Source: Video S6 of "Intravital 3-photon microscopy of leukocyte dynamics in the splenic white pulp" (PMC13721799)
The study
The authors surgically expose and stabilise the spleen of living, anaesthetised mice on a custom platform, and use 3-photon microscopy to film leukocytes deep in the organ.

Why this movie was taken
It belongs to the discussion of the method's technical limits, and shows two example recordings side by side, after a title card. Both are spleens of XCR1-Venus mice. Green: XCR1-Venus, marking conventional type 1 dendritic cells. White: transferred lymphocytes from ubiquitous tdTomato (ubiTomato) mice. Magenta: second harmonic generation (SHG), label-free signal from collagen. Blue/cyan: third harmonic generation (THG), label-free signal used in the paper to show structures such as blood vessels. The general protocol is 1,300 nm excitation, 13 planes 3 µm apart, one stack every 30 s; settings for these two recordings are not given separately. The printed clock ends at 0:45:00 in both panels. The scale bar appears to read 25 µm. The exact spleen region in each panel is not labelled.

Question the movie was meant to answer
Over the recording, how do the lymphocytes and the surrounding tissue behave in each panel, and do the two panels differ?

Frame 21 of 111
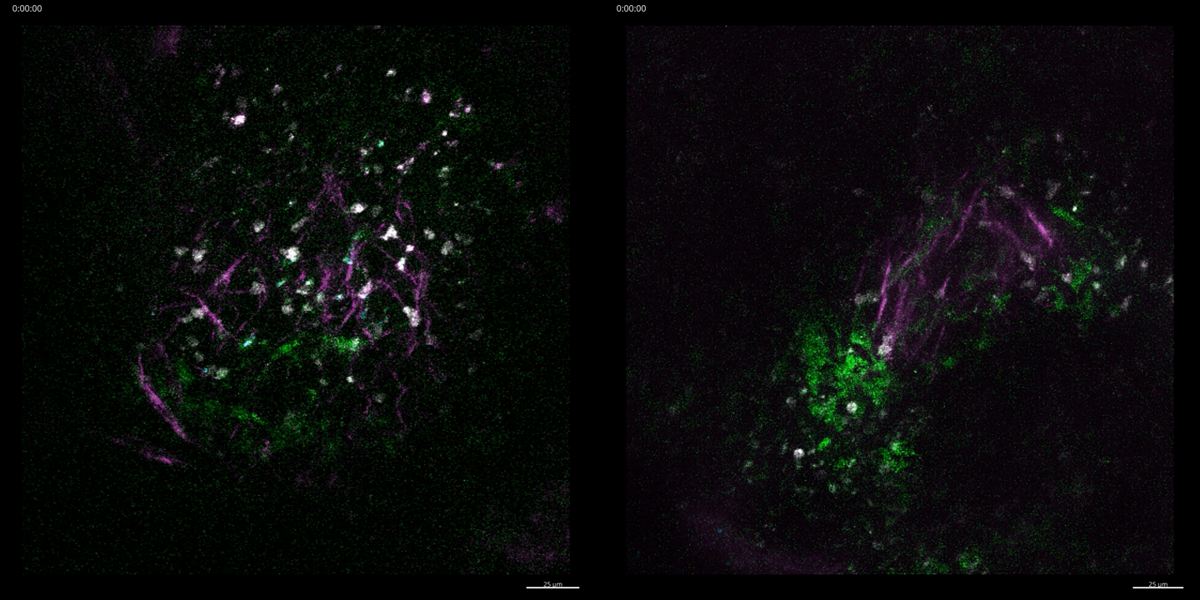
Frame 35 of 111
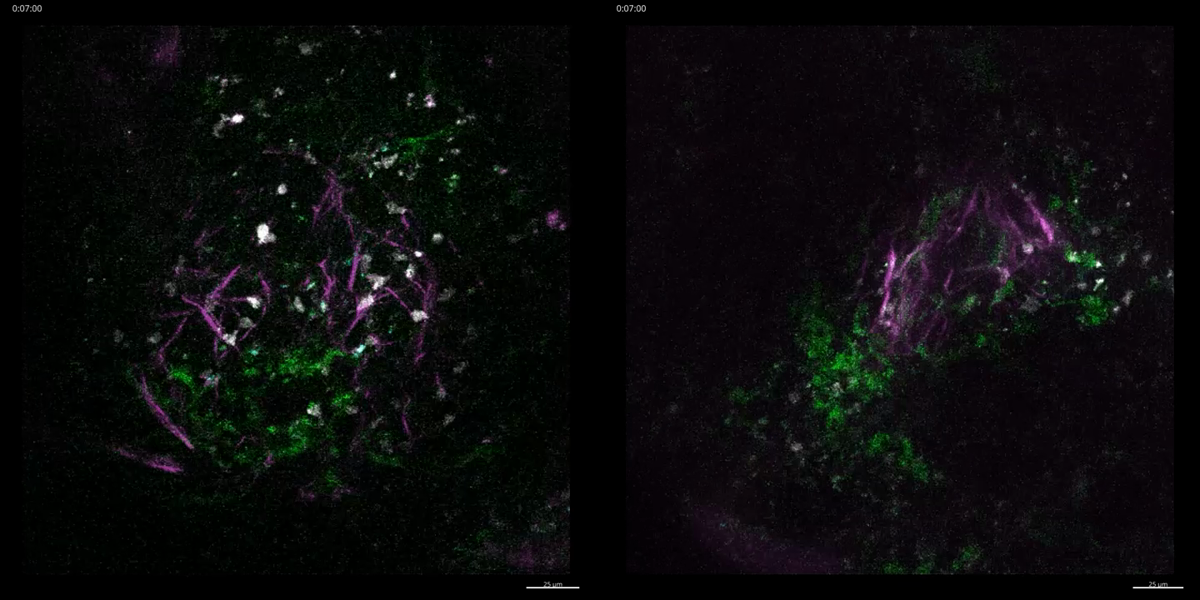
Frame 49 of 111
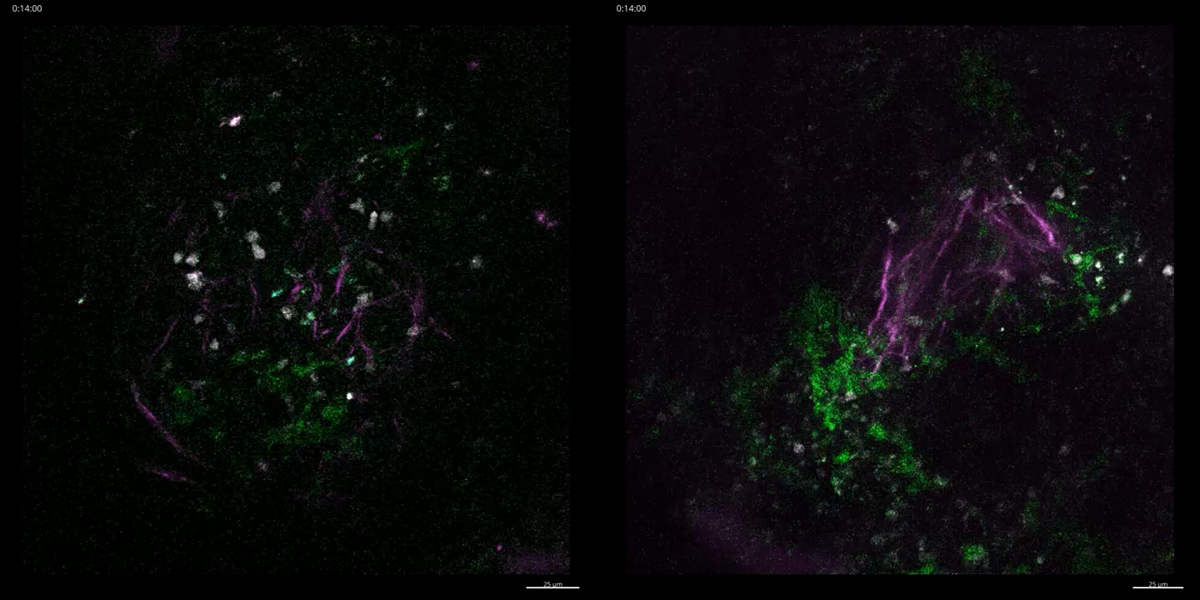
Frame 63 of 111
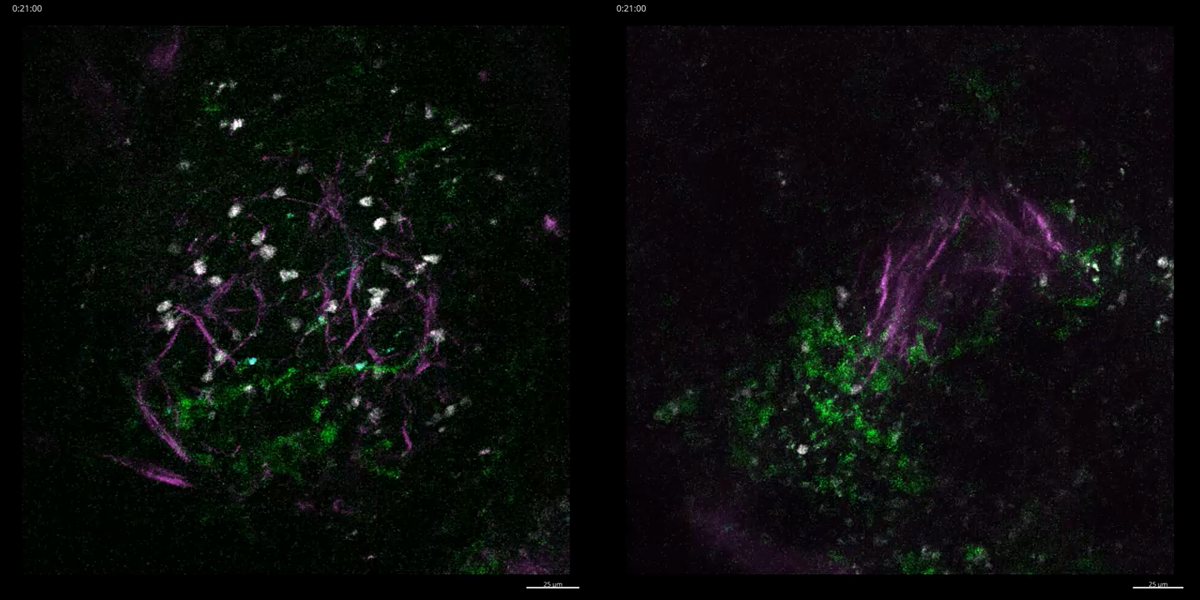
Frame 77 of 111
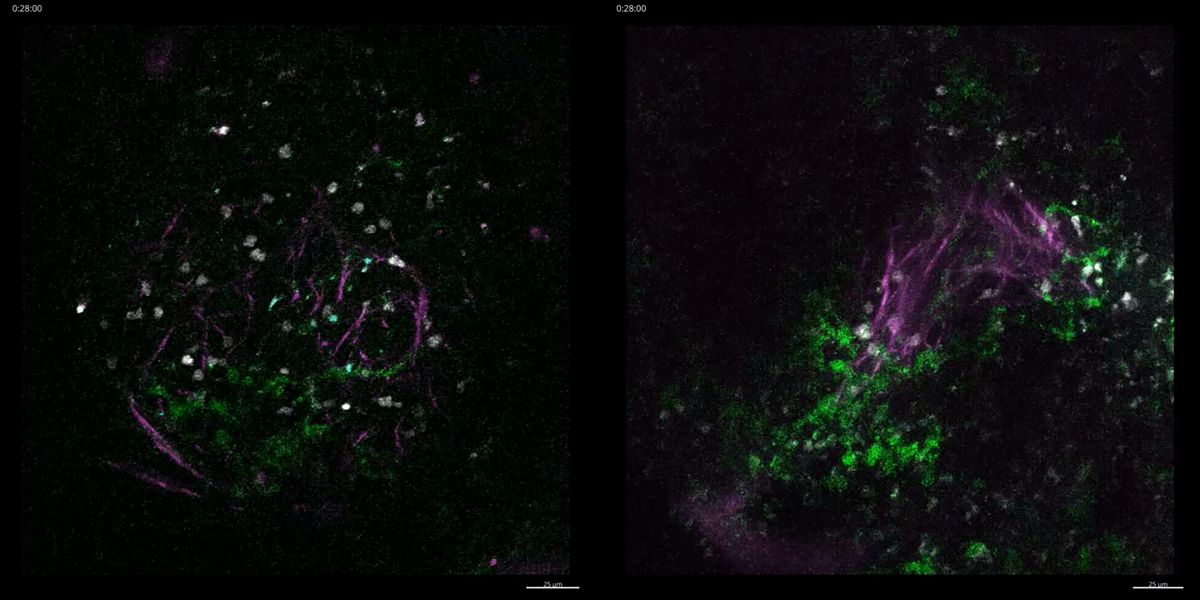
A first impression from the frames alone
Lymphocytes lose displacement within about ten minutes while tissue architecture stays intact. Frames: many irregular, shifting lymphocytes become mostly compact and stationary by about 10:00, and stay so while mesh and cDC1 network keep their layout. Earlier tracking put cells shifting more than 5 µm in 2.5 min at nearly half at first, a quarter by 3-5 min, and a tenth or fewer between 10:00 and 20:00. Known: crawling needs ATP, warmth and a supplied tissue. Inference: so fast a fall suggests an acute shared insult such as perfusion, oxygen or temperature loss rather than many separate antigen contacts, since most stopped cells lie away from obvious cDC1 signal. Local light damage is another option.

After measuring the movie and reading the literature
Crawling spleen cells mostly halt within ten minutes
In one live mouse spleen recording, about half of the tracked white blood cells crawl at first but only about one in seven does ten minutes later, which is the imaging-damage failure the authors chose this movie to show.

Lymphocytes in the left spleen do lose movement. With the tissue's own drift removed using the collagen mesh, 20 of 44 bright-cell tracks typically shift more than 5 µm in 2.5 minutes at 0-5 minutes. At 10-15 minutes 6 of 44 do, and at 35-40 minutes 5 of 43. Tighter linking gives the same shape, and a tracking-free measure agrees: the white image increasingly resembles itself 2.5 minutes later, 0.49 rising to 0.72 by 20 minutes. Motion does not return when brightness does.

The same code finds no clear equivalent elsewhere. Moving tracks over the same interval go from 21/47 to 15/42 in Video S3 white pulp, 25/48 to 22/42 in corrected S2 white pulp, 16/45 to 13/40 in lymph node, and 19/46 to 13/40 in this movie's right panel; all change intervals include zero. They lean downward in most, and red pulp falls from 13/39 to 5/41 tracks though its step fraction barely changes, so modest early falls are not unique. Only the left panel's interval excludes zero. S2 white pulp also slows late, 49% to 31% of steps.

Three parts of the finding need narrowing. The stop holds in the top and middle of the field, but not in the bottom third, where few cells were tracked and 7 of 18 tracks still move after 25 minutes. The tissue is not strictly unchanged: collagen correlation with the first frame falls to 0.59 by ten minutes, so depth is probably drifting and some different cells may be entering the view. Rounding is slight. Collagen spots tracked as a control read 15-25% throughout, so trust the change, not the levels.

The cause is untested here: power, depth, temperature, oxygen and flow are not given. Contact arrest looks unlikely because cells far from XCR1 signal slow most. The authors attribute stopping to drift raising laser exposure, with heating and phototoxicity. Drift and an early rise in white and collagen signal fit this, but white follows XCR1 and THG only weakly, so a power change is not shown. Oxygen loss could also slow T cells, and the Methods mention stopping from blood loss.

The panel is labelled "Issue: Cells stopping". The finding is thus the stated purpose of the movie; only a time course from one projected recording is added. It is a known technical failure and should score low. The useful test is the original z-stacks with logged power, then a neighbouring unexposed region.

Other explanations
1. Depth drift brings a slower set of cells into view, about 10%. For: SHG correlation with the start falls to 0.59 by 10 min; 2D projection. Against: collagen loops and cDC1 patch stay recognisable, cells stay in place across overlays, authors label the panel as stopping. Needs the z-stacks; cannot be run.
2. Loss of perfusion or oxygen, about 12%. For: Methods warn blood loss stops cells; T cells average 2.7 µm/min below 5 mmHg. Against: no sign of it in the movie, but flow is not visible. Needs a flow dye or oxygen probe; cannot be run.
3. Cooling or anaesthesia, about 4%. For: also shared. Against: protocol waits 1 h before imaging. Temperature not recorded; cannot be run.
4. Dimming or in-plane drift artefact, about 2%. Against: motion stays low when brightness returns; survives registration; same code keeps controls moving.
5. Dendritic-cell or antigen contact, about 2%. Test: cells more than 8 µm from XCR1 signal fall from 0.49 to 0.09, nearer cells from 0.31 to 0.16. Far cells fall most, against contact arrest.

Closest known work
Nearest opened: PMC13721799 (source): same movie, same stopping, same heating/phototoxic account. Left over: only the time course (20/44 to 6/44 moving tracks in ten minutes). It cites reference 12 for the same in lymph nodes; I did not identify or open that paper.
PMC6423744 (passages opened): T cells slow below 5 mmHg oxygen in marrow, stalled tumour T cells revive on oxygen breathing; supports the oxygen rival, no imaging-induced stop.
PMC11466647 (passages opened): three-photon marrow imaging at 1650 nm, up to 120 mW, no photodamage found and B-lineage motility similar to two-photon; the safe-regime counterpart.
PMC7997974 (passages opened): power control in lymph node multiphoton imaging; photodamage occurs below visible burning. Not lymphocyte stopping.
PMC7237890 (not opened; abstract): T cell migration routes in spleen; no imaging-induced stop in the opening shown.

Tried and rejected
120 blobs per frame diluted the effect (0.19 to 0.08). SHG-blob control swapped links along fibres, flat 15-25%. Brightness as a power readout: inconclusive. My earlier wording "field-wide" is withdrawn: the bottom third does not stay stopped. S2 original panel was low but did not fall (13% to 27%, then 15-22%), noisy, so the corrected version was preferred. mmc5 (overlaid tracks) and mmc6 (few cells) not measured. A check failed; a check stopped part-way.

